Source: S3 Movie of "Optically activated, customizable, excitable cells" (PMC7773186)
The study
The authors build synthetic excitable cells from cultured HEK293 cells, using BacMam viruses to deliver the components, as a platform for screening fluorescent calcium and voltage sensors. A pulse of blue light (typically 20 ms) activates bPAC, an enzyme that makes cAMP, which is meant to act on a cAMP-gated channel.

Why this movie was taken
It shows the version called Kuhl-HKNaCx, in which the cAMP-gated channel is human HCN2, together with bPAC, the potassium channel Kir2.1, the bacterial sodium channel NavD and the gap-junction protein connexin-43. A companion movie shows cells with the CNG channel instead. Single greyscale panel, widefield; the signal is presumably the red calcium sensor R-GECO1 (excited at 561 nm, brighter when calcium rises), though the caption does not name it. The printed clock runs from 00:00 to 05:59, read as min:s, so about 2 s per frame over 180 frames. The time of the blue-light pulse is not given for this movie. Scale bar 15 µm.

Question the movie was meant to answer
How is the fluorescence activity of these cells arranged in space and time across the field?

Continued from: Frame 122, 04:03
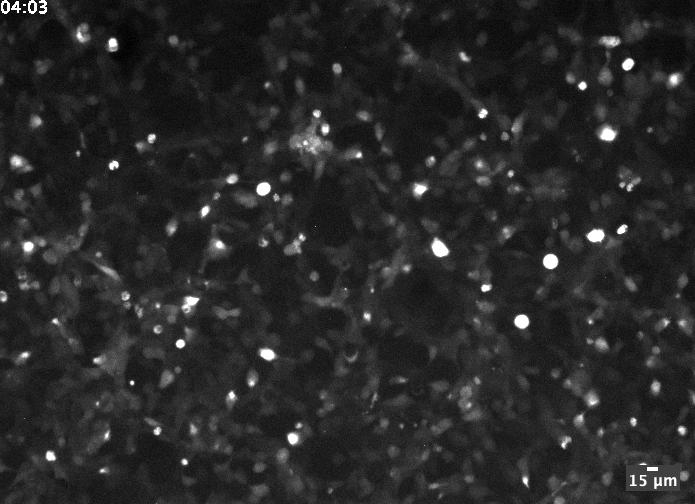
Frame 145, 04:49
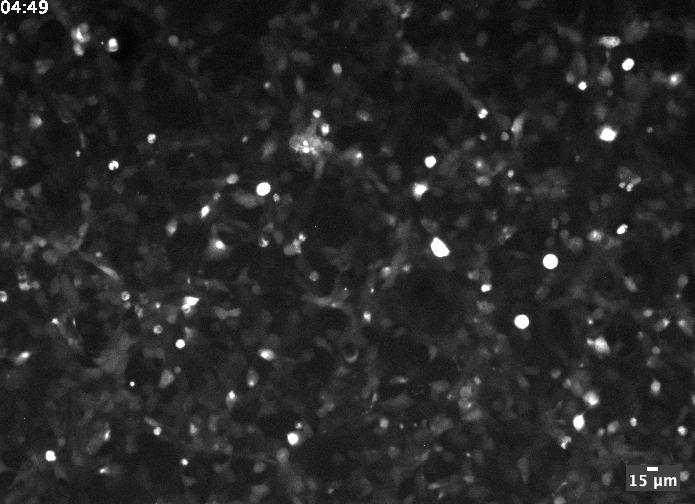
The second flash at 04:01 is followed by only a weak, late echo of the first response. From about 04:11 to 04:31 scattered cells across the whole field start about three times as often as beforehand, then the rate falls back. After 02:00 hundreds of cells had joined within seconds; now fewer than one in ten of them rise again. If bPAC made cAMP both times, the layer has become refractory, perhaps because calcium stores are not refilled or NavD and HCN2 have not recovered. Sensor loss is an unlikely cause, since individual cells still reach full brightness.

In the lower-right group, the upper of the two earlier right-hand cells stays dim from 04:11, then rises by 04:43 and peaks by 04:47. This is at least its fourth rise, at intervals of 40–60 s, as store-release oscillations with refilling or repeated HCN2-driven depolarization would give. About 70–100 µm below, three close cells respond in turn: by 04:25 one brightens and a flattened neighbour flashes; by 04:33 the cell between them has risen and the flattened one is fading. A lag of several seconds over some 35 µm suits messenger diffusion through connexin-43, or released ATP, better than a conducted spike, though coincidence remains possible, more so while onsets are frequent everywhere.

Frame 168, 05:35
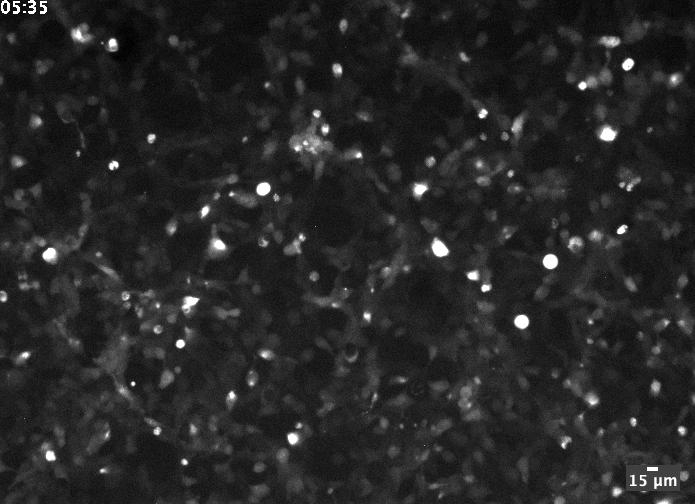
The layer is back to sparse, asynchronous activity, and the lower-right group's local cluster has ended. The repeating cell there and a bright cell about 100 µm below it both fall sharply by 04:57. Nearly matched falls could mean a shared local signal stopping, but the upper cell has cycled alone before, so coincidence is at least as likely. Its rise was again brief, more like a store-release oscillation or a short bout of HCN2-driven firing than lasting damage.

To the right of centre, three separate cells then respond within about 15 s: one just beneath a constantly bright round cell pulses from 05:05 to about 05:19 and recovers, while two others, rising around 05:13 to 05:19, remain lit at 05:35. Cells between them stay largely dim, so connexin-43 spread is unproven. The round cell beside the first does not change.

A cell near the left edge switches on sharply between 05:27 and 05:35, and a process below the lower-left cluster fills, again without a front. With 90 s gone since the flash at 04:01 and onsets no more frequent than before it, spontaneous triggers seem likelier than lingering cAMP.

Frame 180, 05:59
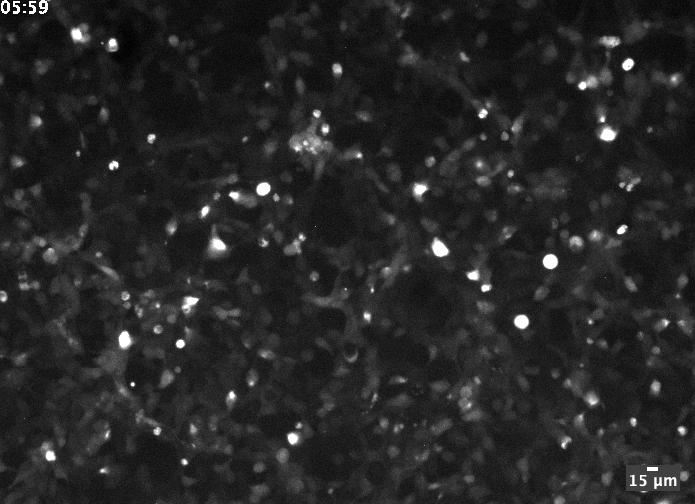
The layer ends the movie in sparse, asynchronous activity, with calcium clearing from some cells as others start. Just below the lower-left cluster, one cell shows a small bright spot by 05:39 that grows into a bright, cell-sized body by about 05:51 and stays lit at 05:59. So gradual a build-up fits accumulating store release or sustained calcium entry better than one NavD spike, although rounding up would also concentrate the sensor signal. The flattened cell beside it barely changes, so connexin-43 spread is again not evident.

A rounded cell toward the left edge holds its calcium until 05:43, then loses it stepwise to near baseline. A cell below it, bright at 05:35, is dim within 4 s, so clearance still differs between cells. The repeating cell in the lower-right group pulses a fifth time around 05:45, nearly a minute after its last peak, again without its neighbours.

Across the field, activity was mostly isolated, apart from the staggered rise that began 2–4 s after the flash at 02:00, its weak echo after 04:01 and a few local groups. No travelling front was resolved. The timing makes a light-driven origin likely for the large response, but without a voltage record or cells lacking bPAC or HCN2, the HCN2 step remains unproven.

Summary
HEK293 cells were given Kir2.1 to hold a negative resting potential, HCN2 to depolarize them, NavD to spike and connexin-43 to couple neighbours. Blue light makes bPAC produce cAMP, which favours HCN2 opening. The presumed R-GECO1 signal reports calcium, a delayed and indirect readout of any spike.

From 00:00 to 01:58, scattered cells raised and cleared calcium independently, about four onsets every 10 s. At 02:00 and again at 04:01 dim cells across the whole field brightened by about 6–7% for one frame. These flashes probably mark two blue pulses, because R-GECO1 responds to blue light directly and relaxes within about a second (PMC3586699). After the first, calcium rose from 02:04 in several hundred cells, most of them by 02:14; clearance dominated by about 02:24, and onsets stayed more frequent than before until about 03:00. After the second, only a weak echo followed from about 04:11 to 04:31. Pulses lasted from a few seconds to tens of seconds, probably because cells differ in calcium source, repolarization and pump capacity.

The 2–4 s delay fits bPAC's cAMP, which drives currents that peak within about a second and halve in about 10 s in neurons (PMC8522238). Calcium alone cannot show HCN2 current or NavD spikes.

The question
The movie largely answers this. Activity has two modes. Before 02:00, and mostly after about 03:00, single scattered cells switch on and off while their neighbours stay dim (00:00, 03:20, 05:59). Between them comes one field-wide but patchy response, begun by 02:04, broad at 02:08 and fading by 02:30. It is densest at lower left, and many cells do not respond.

The authors describe HCN2 activity as a spreading, wave-like pattern. The lit area does grow over about 10 s, but onset times show almost no order across the field, apart from a lag of under 2 s from top to bottom, and little similarity between neighbours beyond about 25 µm. A single front slower than roughly 500 µm/s should have stood out; a fast electrical wave would be missed at 2 s sampling. A shared light trigger with cell-specific delays fits best. Which step makes a cell respond is not answered.

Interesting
1. The second flash recruits fewer than one in ten of the first responders, starting about 10 s after it instead of 2–4 s (02:08 against 04:25). The companion CNG movie shows flashes at the same two frames and also a much weaker second response. Unrefilled stores, NavD or HCN2 inactivation, or weaker cAMP production could explain this. I am confident of the difference, not of its cause. Test by varying the interval between pulses, with a cAMP sensor and voltage imaging, and with cells lacking bPAC.

2. One lower-right cell pulses five times, near 02:20, 03:00, 03:57, 04:47 and 05:45, while its neighbours do not follow it consistently. Store-release oscillation or recurrent HCN2 drive could set this rhythm of 40–60 s. I am confident of the repeat, not of its cause. Test with store depletion, an HCN blocker such as ivabradine, and voltage imaging.

3. At the left edge a bright rounded cell breaks into small bodies from 02:58, while cells within about 50 µm light at 02:54 and 03:02. Three cells at lower right also respond in turn from 04:25 to 04:33. ATP from a failing cell or messengers through connexin-43 could explain these. Confidence is moderate for the first group and low for the second. Test with apyrase, gap-junction block and cells without connexin-43, against shuffled onset times.

